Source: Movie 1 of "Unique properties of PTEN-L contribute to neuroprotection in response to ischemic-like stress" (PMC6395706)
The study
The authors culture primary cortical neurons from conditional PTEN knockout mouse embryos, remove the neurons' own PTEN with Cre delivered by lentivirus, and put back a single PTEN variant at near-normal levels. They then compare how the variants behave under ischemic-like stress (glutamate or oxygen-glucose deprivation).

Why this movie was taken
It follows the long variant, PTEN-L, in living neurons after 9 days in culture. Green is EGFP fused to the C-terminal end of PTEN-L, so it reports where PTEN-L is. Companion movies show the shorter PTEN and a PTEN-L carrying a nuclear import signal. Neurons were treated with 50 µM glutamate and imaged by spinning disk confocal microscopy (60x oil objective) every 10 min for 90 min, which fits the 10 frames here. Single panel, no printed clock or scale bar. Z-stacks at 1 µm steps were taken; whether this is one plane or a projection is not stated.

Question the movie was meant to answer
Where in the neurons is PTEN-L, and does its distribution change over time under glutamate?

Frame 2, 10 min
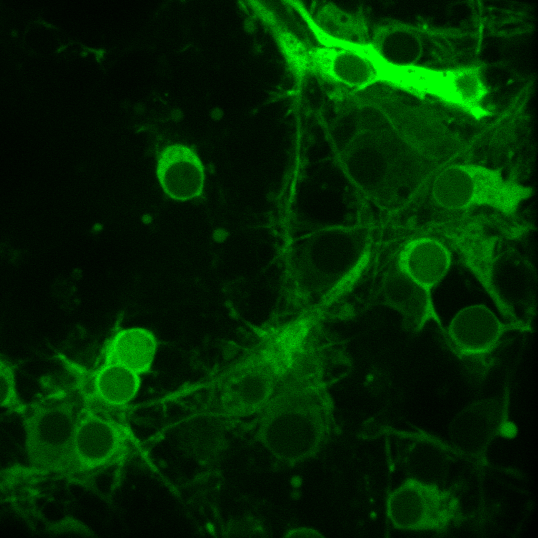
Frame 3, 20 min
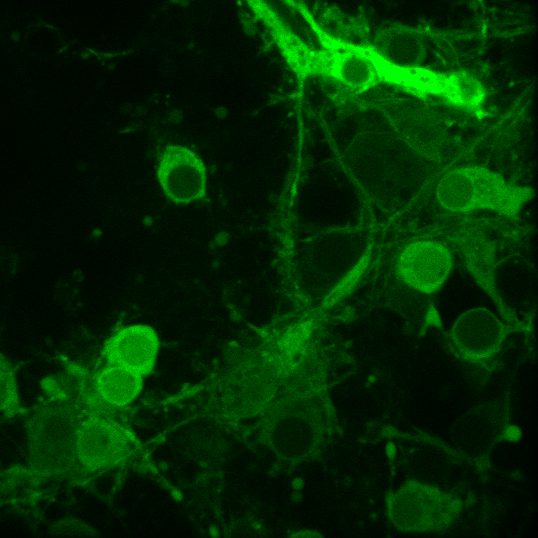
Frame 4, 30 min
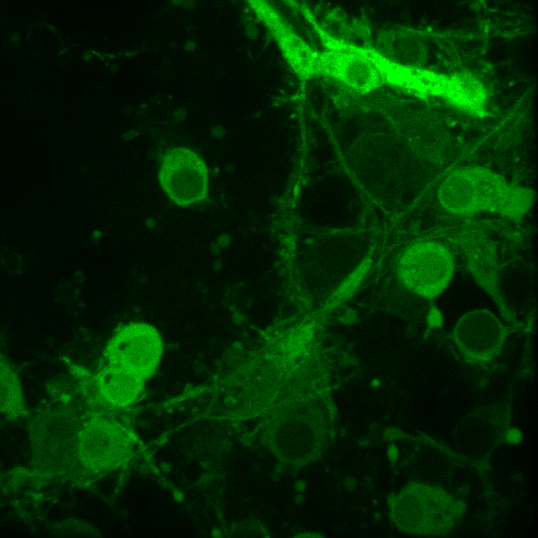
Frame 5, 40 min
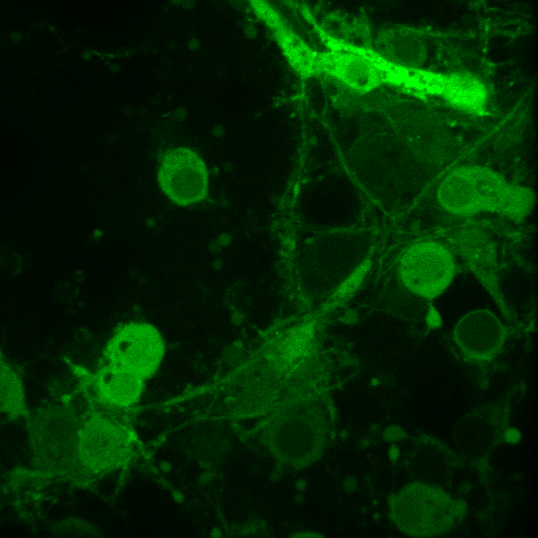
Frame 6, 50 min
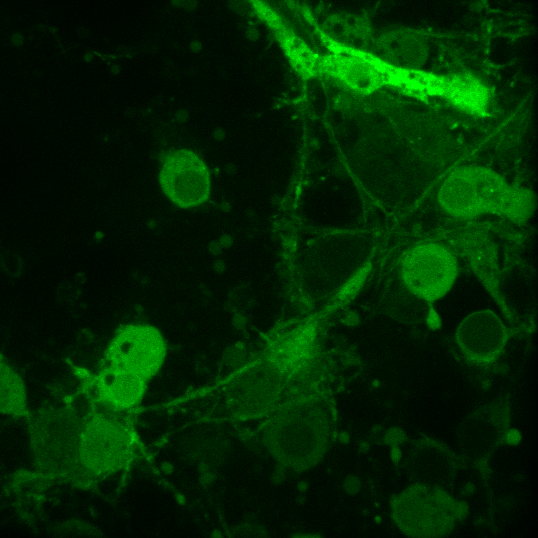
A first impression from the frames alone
PTEN-L loses nuclear exclusion in asynchronous, lasting, cell-autonomous steps that stop near equality. Seen: each nucleus gains much of its signal within about one ten-minute interval, at a different time in each neuron, then creeps toward the cytoplasmic level without reversing. No clearly outlined nucleus strongly exceeds its cytoplasm. Known: a full-length PTEN-L-EGFP fusion is above the size that usually crosses nuclear pores freely. Inference: a threshold event per cell, such as delayed calcium deregulation followed by pore or envelope damage, would release the barrier while the plasma membrane still holds the protein in. Regulated import that saturates, loss of a cytoplasmic anchor, or cleavage to a small EGFP-bearing fragment could look the same. If this is barrier failure, nuclear PTEN under excitotoxicity may partly report general nuclear leakiness rather than targeted translocation.

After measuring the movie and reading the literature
Glutamate blurs the neuron's nuclear boundary
After glutamate, the nucleus-to-cytoplasm contrast of the large protein PTEN-L fades at different moments in 12 of 13 neurons measured, and in a companion movie a nucleus-targeted version spills out of 5 of 15 nuclei, so part of the reported nuclear entry may be a failing boundary; no test here proves that.

No test available here can prove why PTEN-L enters the nucleus: there is no inert large reporter, no calcium signal and no untreated movie. The one usable check, whether a nuclear-targeted form stays put, came out mixed.

What is seen is this. PTEN-L fused to EGFP starts mostly outside the nucleus. After glutamate, 12 of 13 measured neurons lose that contrast, while one stays ringed for 90 min (nuclear/cytoplasmic ratio 0.48 to 0.55), which argues against a global optical change. Onset falls at frame 2, 3 or 4, with half of the responders at frame 3. Ten of 12 end at 0.86-1.09. The first reader's 'step' is too strong: one interval carries more than half the rise in only 5 of 12 cells, and the others creep.

Part of the rise is not entry. Nuclei shrink and the cytoplasm dims. Over the largest interval, intensity times radius cubed gives no clear content gain in 5 of 10 cells with usable outlines, although one plane cannot measure volume. Entry is clearest in the upper pair cell, whose nucleus goes from 66 to 139 at nearly unchanged size.

Ending near equality suggests equilibration. The best support is in the paper's control. PTEN-L with a nuclear import signal is called immobile, yet in 5 of 15 measured cells it spills into the cell body at 20-40 min: one cytoplasm goes from 5 to 25 while its nucleus falls from 114 to 80, and a top-right cell becomes a near-uniform disc. Directed import does not predict outward leakage. Gab2 is also nuclear at 60 min. Against this, 9 of 15 nuclei keep the protein to 90 min, four of the five leakers keep a nuclear excess, and in-plane signal drops in leaking cells, so focus or loss may contribute. A weakened barrier with import still running, release from a cytoplasmic anchor, or a collapsed Ran gradient could each fit. The blots show EGFP near 110 kD in the nucleus, but the strip is cropped.

The paper already plots the mean gain and its approach to the PTEN level (Figure 3b; Supplementary Figure 2). In what I read it does not give single-cell timing, the resistant neuron or the NLS leak, nor does it raise barrier failure. Calcium-driven pore damage in excitotoxic neurons is already known, as cited in PMC5206745, and calcium deregulation has similar timing in PMC9313431. I score this as a new case of a known kind: for these cells, nuclear PTEN-L after glutamate may partly report damage. A large inert reporter would decide it.

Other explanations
(a) Release of a cytoplasmic/membrane anchor (authors' Gab2 idea), then ordinary exchange: about 20%. For: Gab2 binding falls at 60 min; 9 of 15 NLS nuclei stay intact. Against: does not explain NLS protein leaving 5 nuclei. 
(b) Nuclear shrinkage, cytoplasmic swelling, focus and bleaching as the main cause: about 12%. For: 5 of 10 cells show no clear rise in estimated nuclear content. Against: the upper pair nucleus doubles at nearly constant size, the ring neuron stays flat, leaking NLS nuclei shrink yet dim, and fractionation shows more nuclear PTEN-L after glutamate. 
(c) Loss of active transport (Ran gradient/energy) with intact pores: about 10%. For: would free NLS cargo. Against: a fusion running near 110 kD should cross intact pores slowly. Not separable at 10-min sampling. 
(d) Regulated import: about 5%. Against: no nuclear excess and the NLS leak; no band shift for ubiquitin/SUMO. 
(e) Small EGFP-bearing fragment: about 3%. Against: nuclear EGFP band stays near 110 kD, but the strip is cropped at about 100-130 kD.

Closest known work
Nearest opened: PMC6395706 (source): same cells and mean nuclear gain; reads it as translocation. Left as new: single-cell onsets, the non-responder, the shrinkage caveat, and the leak in 5 of 15 NLS cells. 
PMC5206745 (opened in passages): calpain cleavage of nucleoporins and disturbed nuclear transport in ALS motor neurons via calcium-permeable AMPA receptors; cites Bano et al. 2010 (Cell Death Differ 17:119) for pore disruption letting calpain enter the nucleus in acute excitotoxic insult. Same: calcium-driven barrier damage. Differs: tissue, slow disease, other proteins. Bano itself was not found and not opened. 
PMC9313431 (opened in passages): delayed calcium deregulation in glutamate-treated cortical neurons, representative neuron near 30 min; similar timing, no nuclear barrier in the passages read. 
PMC6316434 (opened in passages): review mentioning leaky pores in neurodegeneration. 
PMC8266328 (abstract opening only): PTEN nuclear translocation after oxygen-glucose deprivation, K13R mutant.

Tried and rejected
Local phase-correlation tracking drifted off several nuclei, so centres were set by hand. Radius cubed is only a rough volume guide, since one plane cannot separate shrinkage from rounding up; its unfavourable result is reported all the same. Edge detection failed on the top-right NLS cell once uniform and was replaced by radial profiles; fixed patches served the other leaking cells. A spotty NLS cell beside a bright neighbour was dropped from the leak count. An earlier draft gave the largest N/C dip as 0.06; a check shows larger dips in the two faintest cells, now listed.

